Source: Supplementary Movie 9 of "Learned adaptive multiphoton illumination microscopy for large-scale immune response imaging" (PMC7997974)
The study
The authors train a small neural network to set two-photon laser power at each point from the sample's shape, and use it to film immune cells across large volumes of mouse lymph nodes.

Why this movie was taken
It shows the popliteal lymph node of a living, anaesthetised XCR1-Venus mouse, 24 h after footpad injection of ovalbumin plus LPS. Printed labels: 2nd harmonic (blue; collagen), autofluorescence (pale orange), XCR1 (yellow; type I conventional dendritic cells), HEV (magenta; high endothelial venules), and transferred T cells: polyclonal (green; controls), OT1 (ovalbumin-specific CD8) and OT2 (cyan; ovalbumin-specific CD4). OT1 is red in the opening view but magenta in the closing one, so read the labels on screen. The closing view appears to show cells as spheres with track lines. The scale bar changes with the view (100 µm first, 80 µm last). The last frame's clock reads 54 min; the first frame has none. The frame interval is not stated.

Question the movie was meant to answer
Where are the labelled cell populations in the lymph node at this stage, and how does each move?

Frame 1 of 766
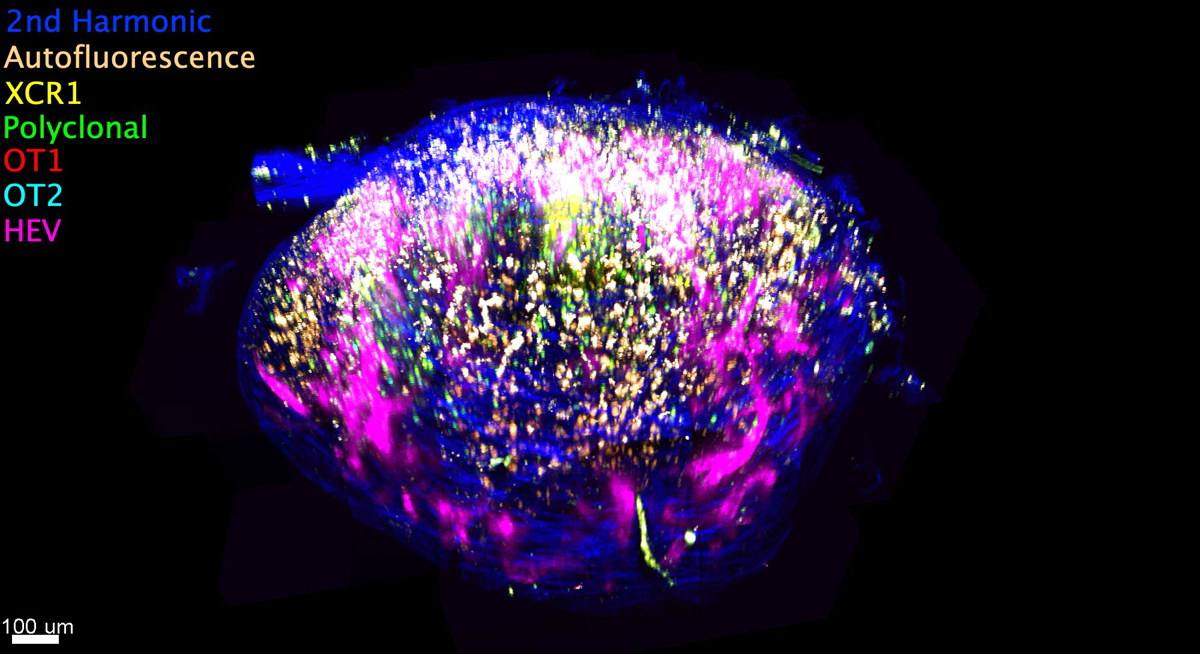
This is a whole popliteal lymph node draining the footpad, 24 h into its response to ovalbumin plus LPS. Its job is to bring rare antigen-specific T cells together with dendritic cells carrying antigen. In lymph nodes generally, lymphocytes leave the blood through high endothelial venules (HEVs) and crawl through the T zone, scanning dendritic cells. XCR1+ dendritic cells excel at cross-presenting antigen to CD8 cells such as OT1, while OT2 cells read ovalbumin peptide on MHC class II. Polyclonal T cells, mostly blind to ovalbumin, give the baseline for position and motility.

Second harmonic from collagen outlines the capsule as a nearly complete shell. Inside, HEVs form thick, branching trunks along the flanks, the likely entry routes for T cells. Bright autofluorescent cells, probably macrophages, are scattered across the node's central face, and XCR1 signal is concentrated in one deeper patch with polyclonal T cells nearby. That is consistent with a T-zone region, though overlapping signals saturate much of the node and hide individual OT1 and OT2 cells. The cells' shared elongation probably reflects poorer depth resolution, not polarised crawling. At 24 h, antigen-specific T cells are often slowed by dendritic cell contacts, but one frame cannot show motility; the tracks should test this.

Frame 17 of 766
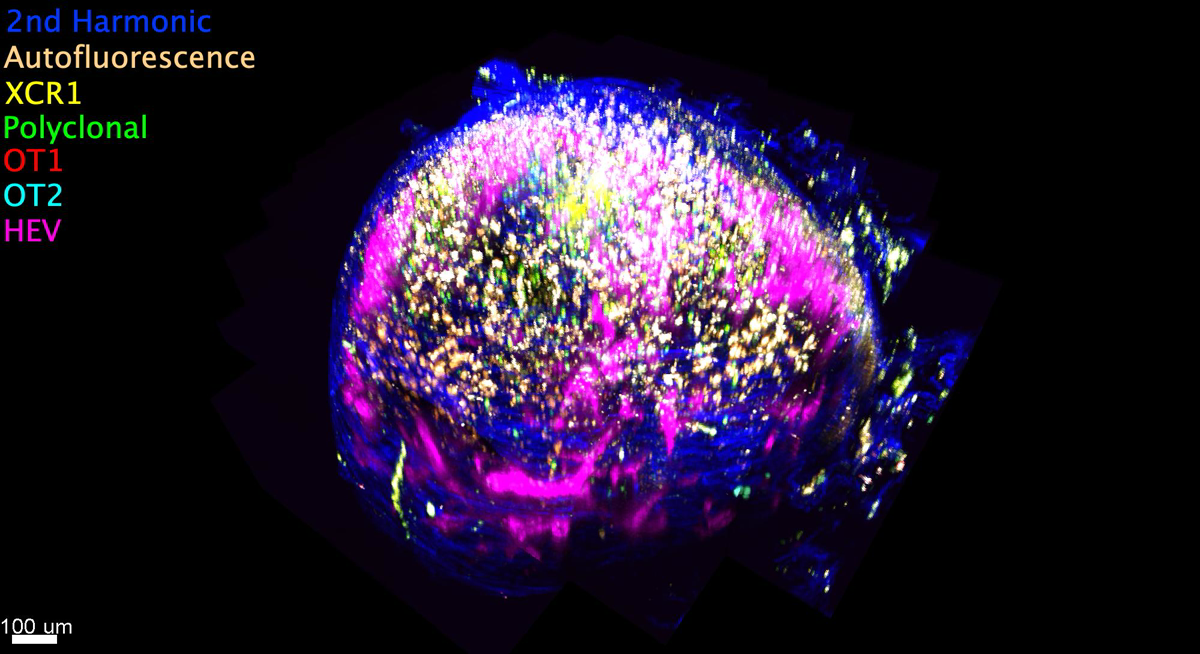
The node itself shows no resolvable response here. The view turns around a static volume, so the cells' shared sweep is not migration, but the turn does reveal how the compartments are arranged. The XCR1 patch barely shifts while nearer autofluorescent cells slide past it, which places it toward the node's core. That supports a dendritic cell-rich T-zone region, with polyclonal T cells and some apparent OT2 signal close by, although overlap in projection cannot establish contact.

HEVs are not confined to the flanks, as I suggested earlier: a branching trunk now faces us, so the network extends around much of the node and probably gives blood-borne T cells several entry sites. Collagen-rich tissue with bright cells comes into view outside the capsule, probably perinodal connective tissue. The cells stay stretched along the same axis as the node turns, which favours optical blur over crawling shape. OT1 cells remain hard to separate.

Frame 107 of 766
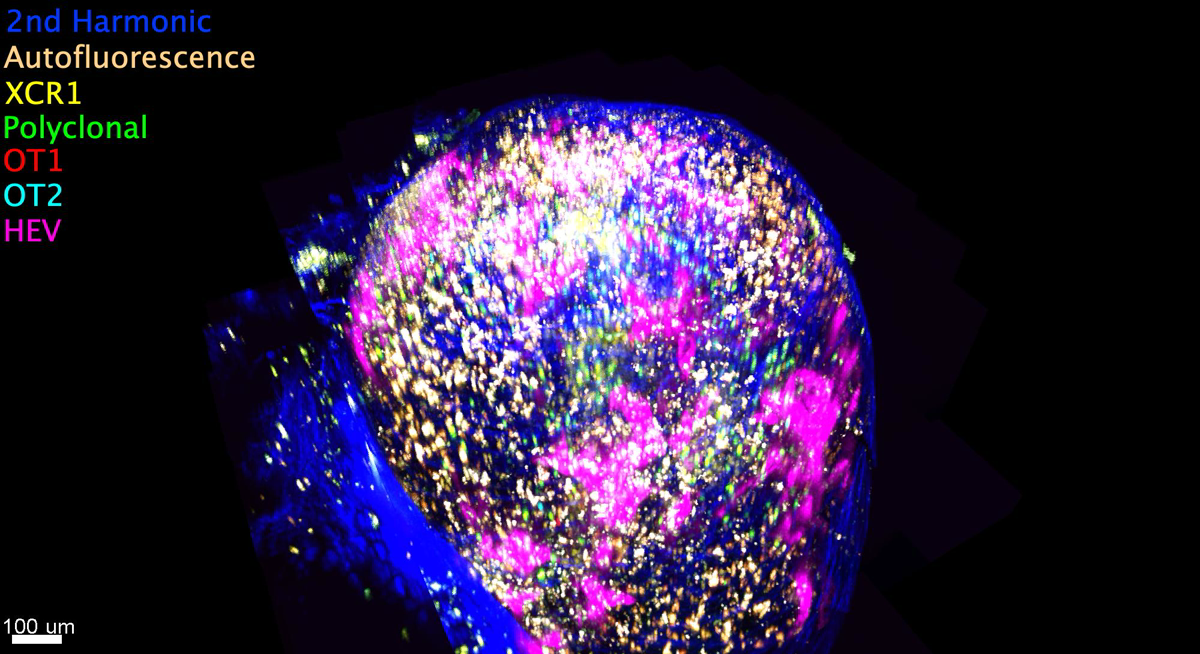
The node still shows no resolvable cell movement: capsule, vessels and cells turn together, so this interval adds anatomy rather than behaviour. From this side, the HEVs break up into separate broad clusters between fields of autofluorescent cells. These are probably neighbouring branches of one venular tree, which would give T cells many entry sites spread across the node. Polyclonal T cells form a hazy zone below the XCR1 patch and between HEV clusters, consistent with T cells occupying the T zone, although projection cannot prove it. OT2 cells may share this zone, but collagen signal lying over polyclonal cells would look the same, so the haze does not identify them.

The XCR1 patch stays nearly fixed throughout the turn, so it lies near the rotation axis. That weakens my claim that it sits in the node's core, because it could equally lie closer to the capsule at the upper pole. A dense collagen sheet with sparse bright cells flanks one side, much thicker than the capsule elsewhere, and is probably perinodal connective tissue. OT1 cells remain unresolved.

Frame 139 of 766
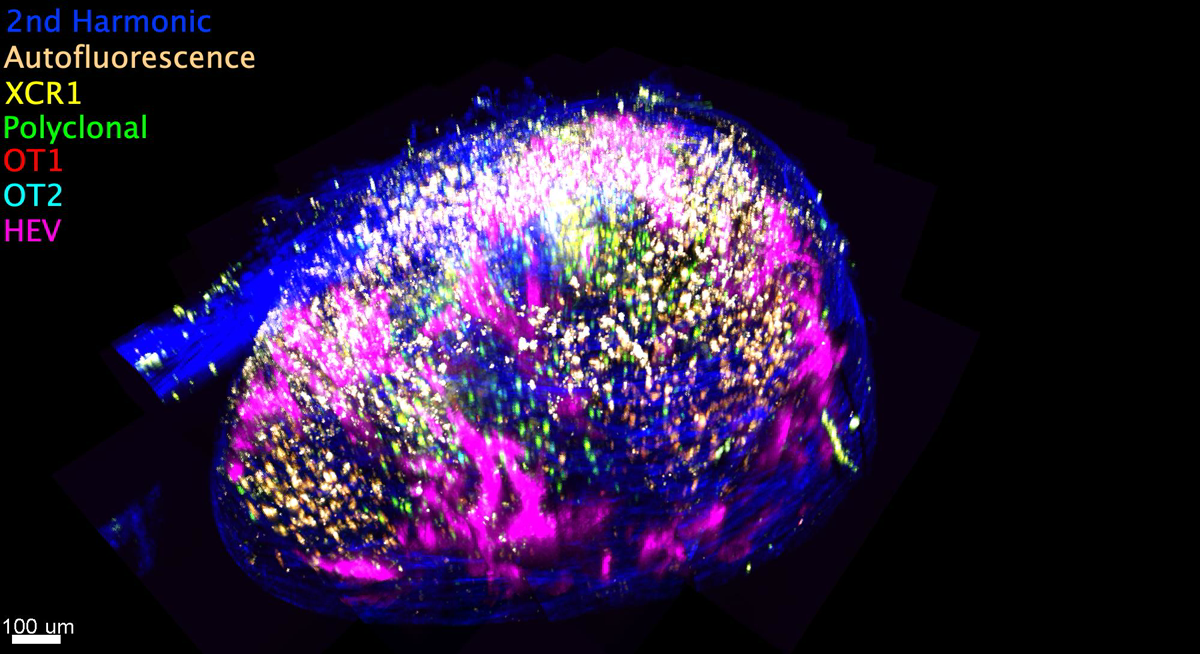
The node again shows no cell behaviour, since vessels, collagen and cells all turn as one body, but this side reveals how its compartments fit together. The autofluorescent cells, which I first described as scattered, now separate into at least two islands, one filling a rounded end of the node. HEV trunks border these islands, and polyclonal T cells with some OT2 signal lie in the band between them. This fits T cells entering and occupying tissue between macrophage-rich regions, which might be medullary or subcapsular, although depth overlap leaves that open.

The dense collagen sheet, seen nearly edge-on, now stands away from the capsule as a flat band. The rounded dark spaces in its outer mesh are probably fat cells, as expected in the popliteal fat pad. A bright thread at the opposite capsule lengthens only because it turns side-on, so it is not a growing process. The XCR1 patch still stays near the rotation axis, leaving its depth unsettled.

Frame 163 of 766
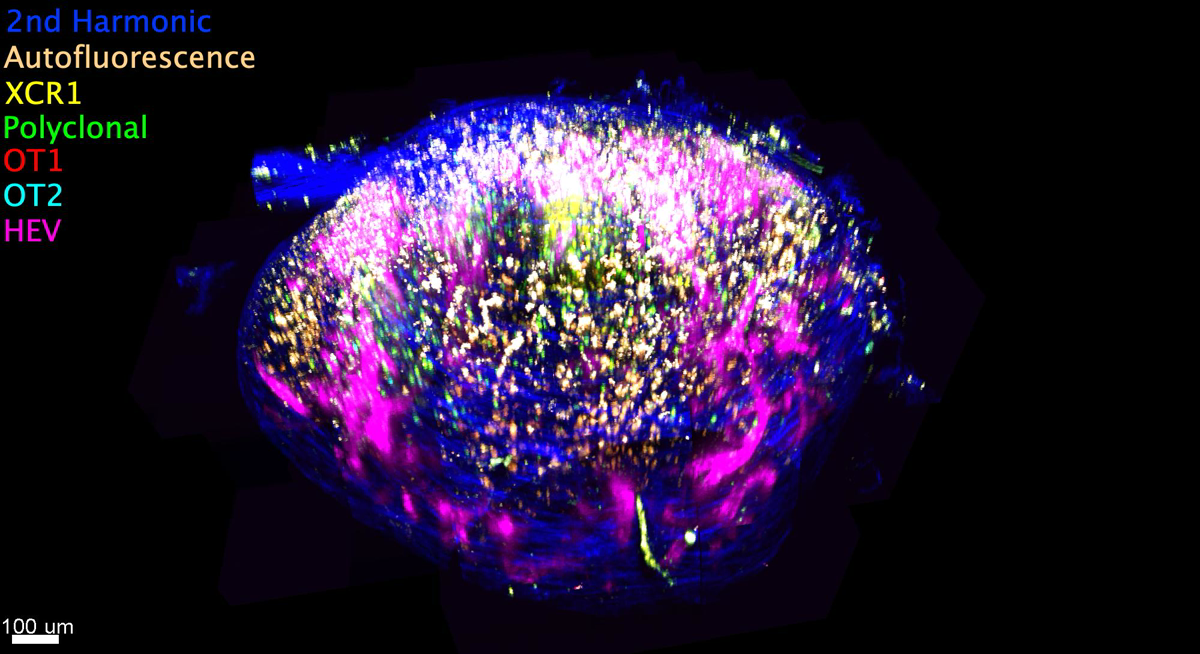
The node's cells still show no movement of their own, because vessels, capsule and cells keep turning together. The turn does strengthen one point: polyclonal T cells and some OT2 cells stay beside the same thick HEV trunk as the angle changes, between the end island of autofluorescent cells and the larger central one. They therefore probably share that tissue rather than merely overlapping in projection, as expected if T cells entering through HEVs spread into adjacent T zone.

The end island narrows as it turns edge-on against the capsule, which suggests a shallow, perhaps subcapsular or medullary, macrophage population. The central island now faces us, flanked by HEV trunks on both sides. Some of its brightest cells line up in short, branching chains, possibly macrophages along medullary sinuses.

The bright thread sweeps across the near face with its shape intact, so it lies at or near the capsule and is probably a fibre or vessel. OT1 cells remain unresolved.

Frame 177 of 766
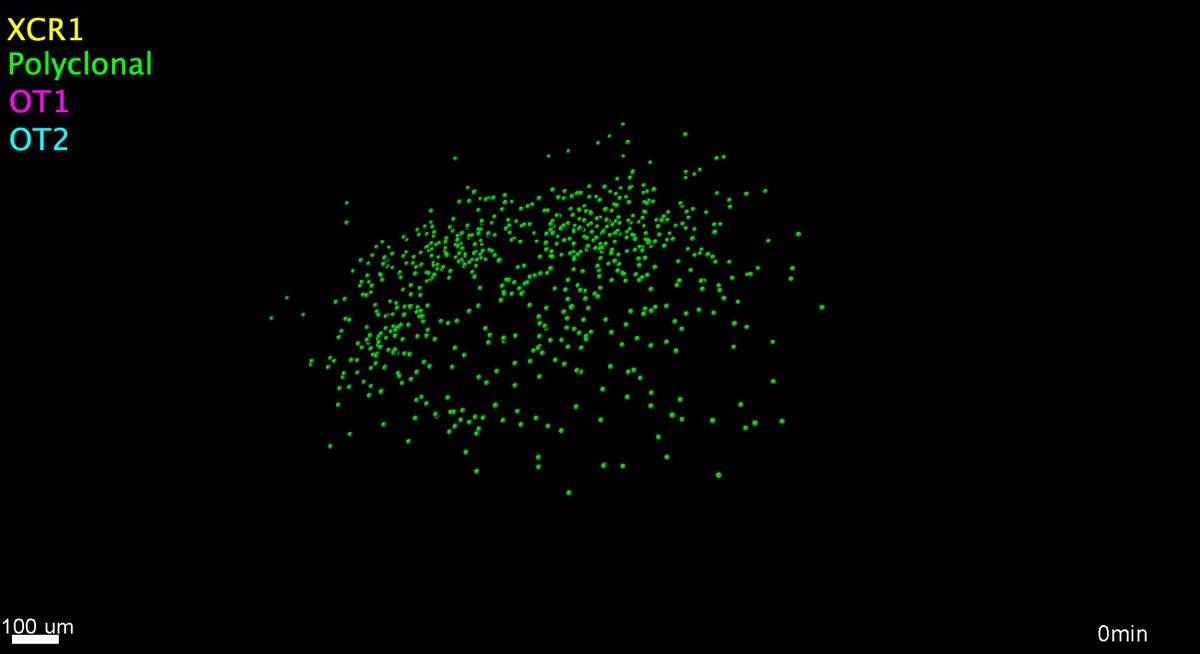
The polyclonal T cells form a patchy territory rather than filling the node evenly. With each cell now reduced to a sphere, hundreds crowd into an arc along the upper side and one flank, with several dense clusters, while cells elsewhere are sparse. If the view still matches the preceding one, the largest cluster overlaps the XCR1 region and another lies beside the flank HEV trunk. This fits T cells entering through HEVs and settling in dendritic cell-rich T zone, a pattern that does not require ovalbumin recognition.

The opposite flank also has large HEVs but few polyclonal cells, so HEV proximity alone does not explain where they gather, contrary to what my earlier notes implied. The nearly empty gaps may be B-cell follicles or macrophage-rich tissue, although cells there could have been missed in detection. XCR1, OT1 and OT2 cells are not drawn yet, and at 0 min there are no tracks to show motility.

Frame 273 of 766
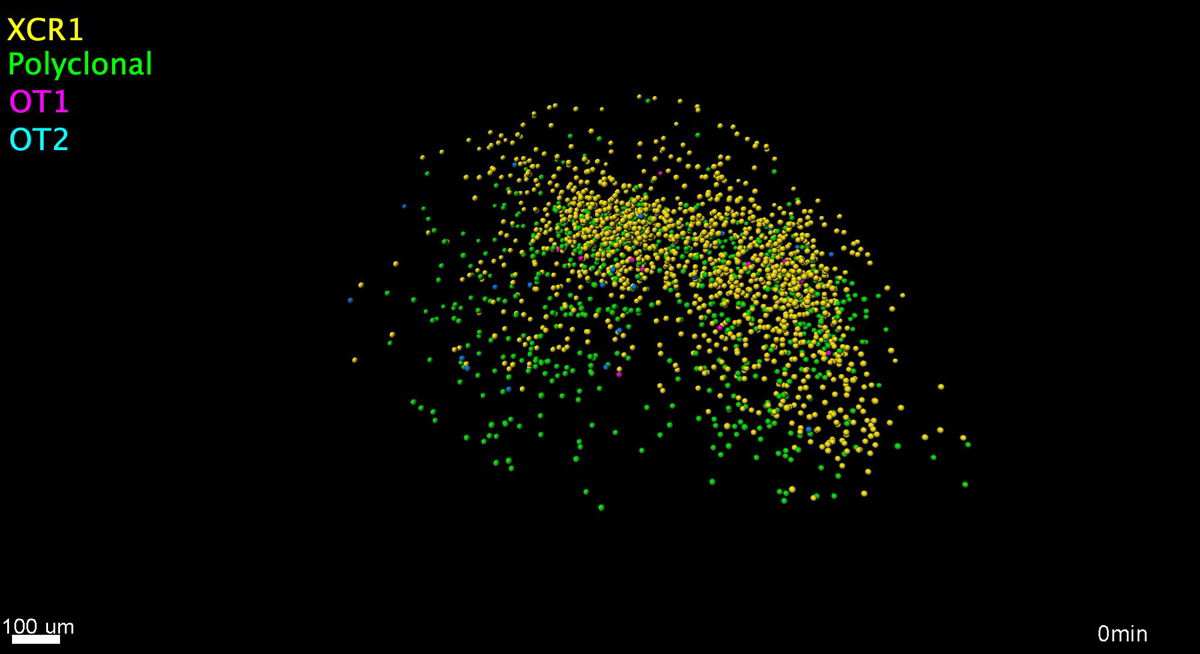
The XCR1+ dendritic cells outnumber every transferred population and form a broad, arched territory along one side of the node, with two dense lobes from this angle. That corrects my earlier picture of one compact XCR1 patch, which was probably just the brightest signal. Polyclonal T cells intermingle with this territory but also extend beyond it, into a region with few XCR1 cells that stays distinct from the angles seen here. T cells therefore do not gather only where these dendritic cells are, and other stromal or dendritic cells may support them there.

OT1 and OT2 cells are now resolvable and rare, about 18 and 21 against more than 540 polyclonal cells. Most OT1 cells lie in or beside the XCR1-rich territory: within 50 µm in projection, a typical OT1 cell has about twice as many XCR1+ neighbours as a typical polyclonal or OT2 cell, from every angle checked. That placement would favour cross-presentation to CD8 cells. OT2 cells are spread much like the polyclonal cells, with several in the XCR1-poor region. CD4 cells are often primed by other dendritic cells, but nothing here tests that, and sphere overlap cannot show contact. The clock remains at 0 min, so motility is still untested.

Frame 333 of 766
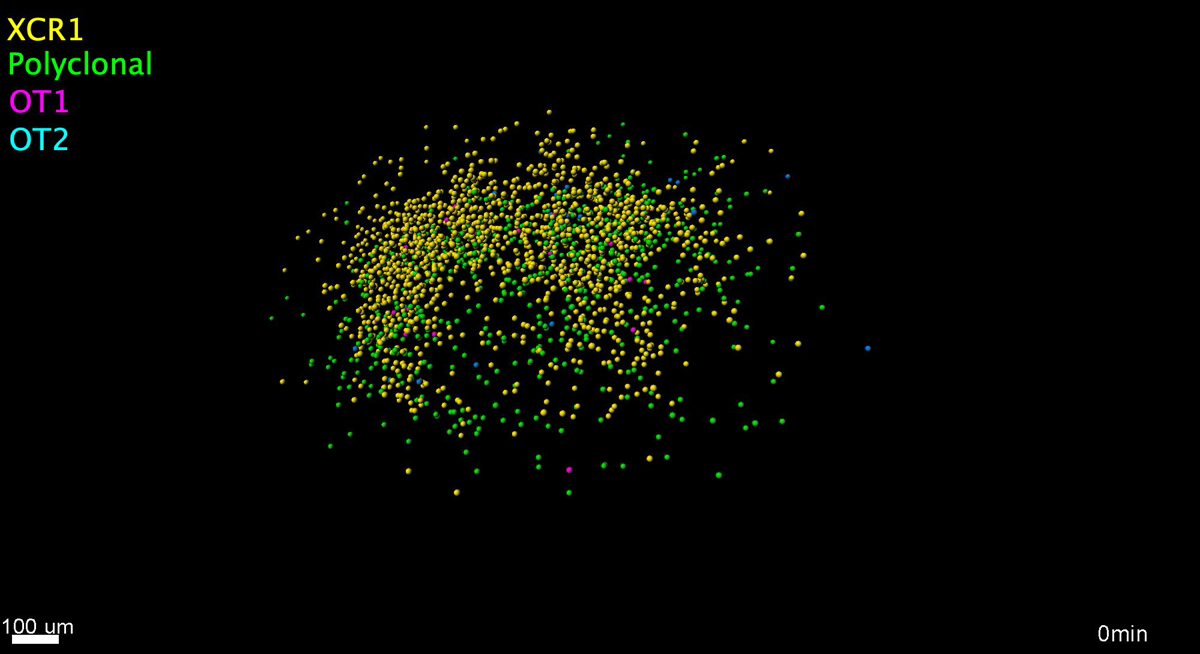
No cell has migrated yet: the clock still reads 0 min and all four populations turn as one body. The turn shows that the XCR1+ dendritic cells form a curved, sheet-like territory rather than a solid mass. One limb narrows to a dense band edge-on, then opens back into an arch around a sparsely populated hollow. This could be T zone and interfollicular tissue curving around a follicle or medulla, though cells missed at depth could also leave a hollow.

Polyclonal T cells thread through both limbs and beyond their edges. Their XCR1-poor region, which I said stays distinct as the node turns, merges with the dendritic cells in projection from this side, so that separation depends partly on angle.

Several OT1 cells remain within XCR1-rich tissue across angles, but one is isolated near the node's margin, well away from the dense dendritic cells. Access to XCR1+ cells is therefore probably common but not universal for OT1 cells at this moment.

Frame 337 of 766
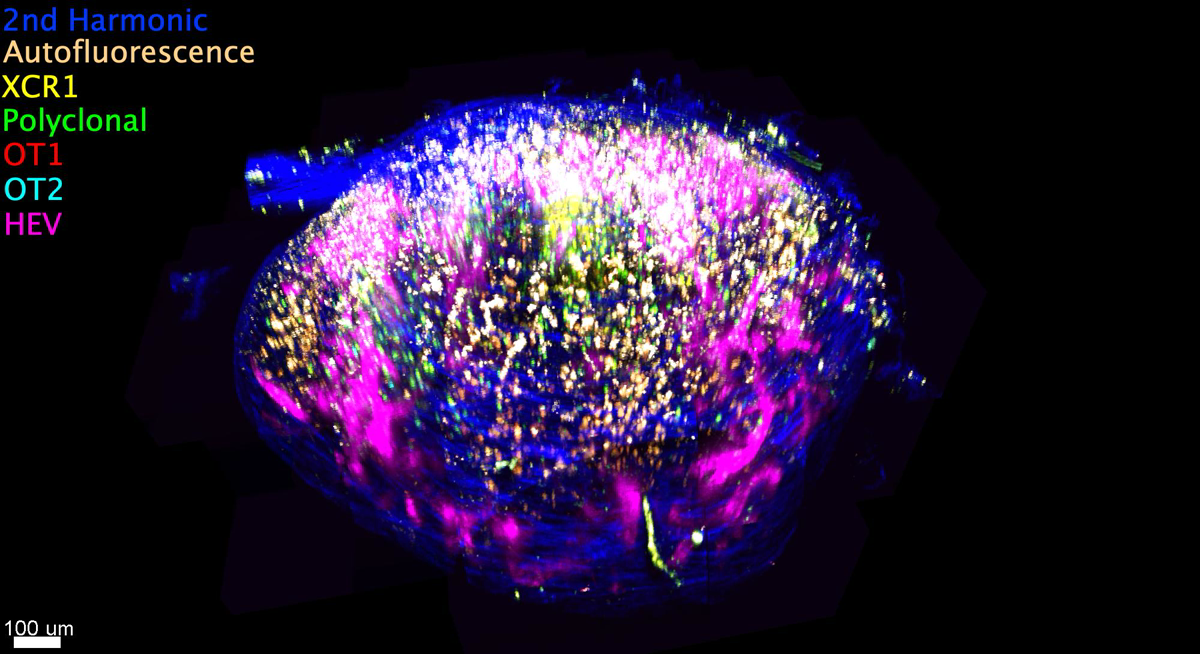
The change here is a return from mapped cell positions to whole tissue, not a response by the node, and no migration can be read. The orientation is unchanged, so the map can be laid over the tissue. The sparsely populated hollow inside the XCR1+ arch falls on only part of the central autofluorescent island, the part with the short, branching chains of bright cells. The rest of the island has a moderate number of XCR1+ and polyclonal cells over it. Macrophage-rich tissue, perhaps medulla, may therefore explain the hollow better than the follicle I offered as an alternative, but the island as a whole does not exclude dendritic cells or T cells in projection. The branching chains largely lack XCR1 spheres, which suggests that autofluorescence was not simply counted as dendritic cells, though it could hide some T cells.

The dense dendritic cell and polyclonal T-cell limbs overlie the HEV-rich upper band and one flank, where T cells could enter beside many dendritic cells. The opposite flank's thick HEV trunks and those near the lower pole have few mapped cells nearby, so vessels alone again do not predict where T cells gather. The isolated OT1 cell would lie near the island's lower edge, away from the main dendritic cell territory.

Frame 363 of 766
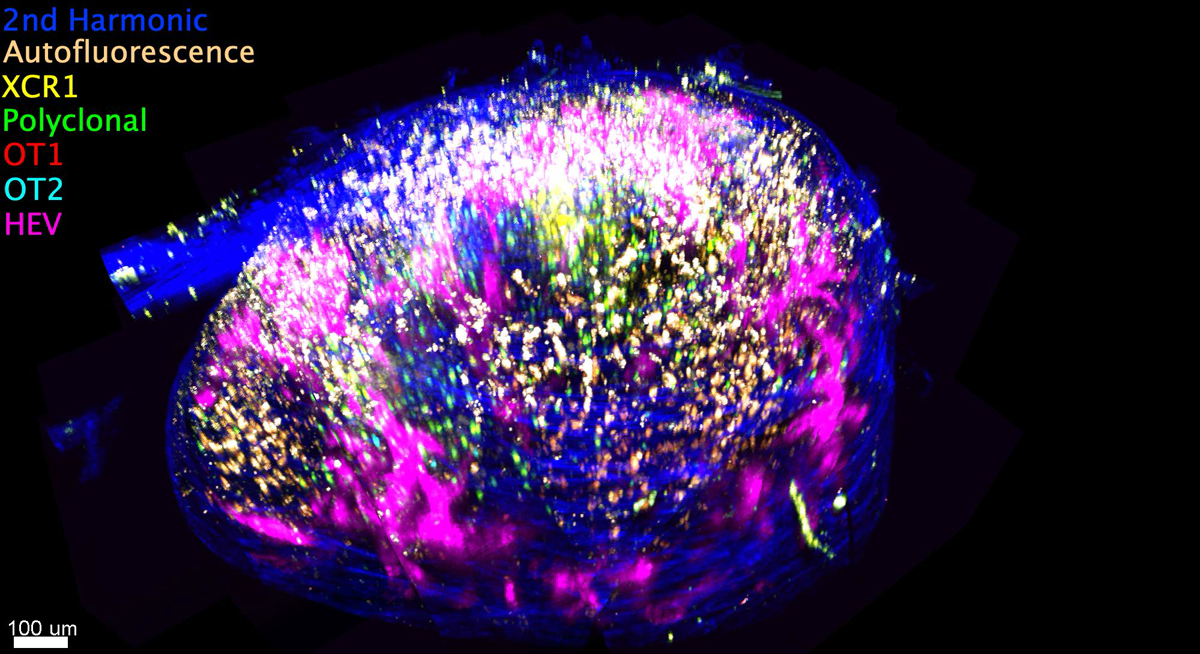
The node's cells still show no migration of their own. The whole tissue turns and enlarges together, but the end island of autofluorescent cells now opens toward us as a rounded compartment. HEVs border much of it: a thick branching trunk on its inner side, a thinner branch below and a cluster above, with almost none inside. In lymph nodes generally, HEVs run through T-zone and interfollicular tissue and avoid B-cell follicles. The island may therefore be a follicle overlain by subcapsular macrophages, an alternative my earlier macrophage-only reading left out. Without a B-cell marker, medulla remains possible.

Polyclonal T cells, with a few probable OT2 cells, line the far side of the thick trunk and largely spare the island. The band they occupy widens as the node turns, so it has real breadth between trunk and central island. This strengthens the case for a T-cell corridor beside an entry vessel, although entry itself is not seen. OT1 cells remain unresolved.

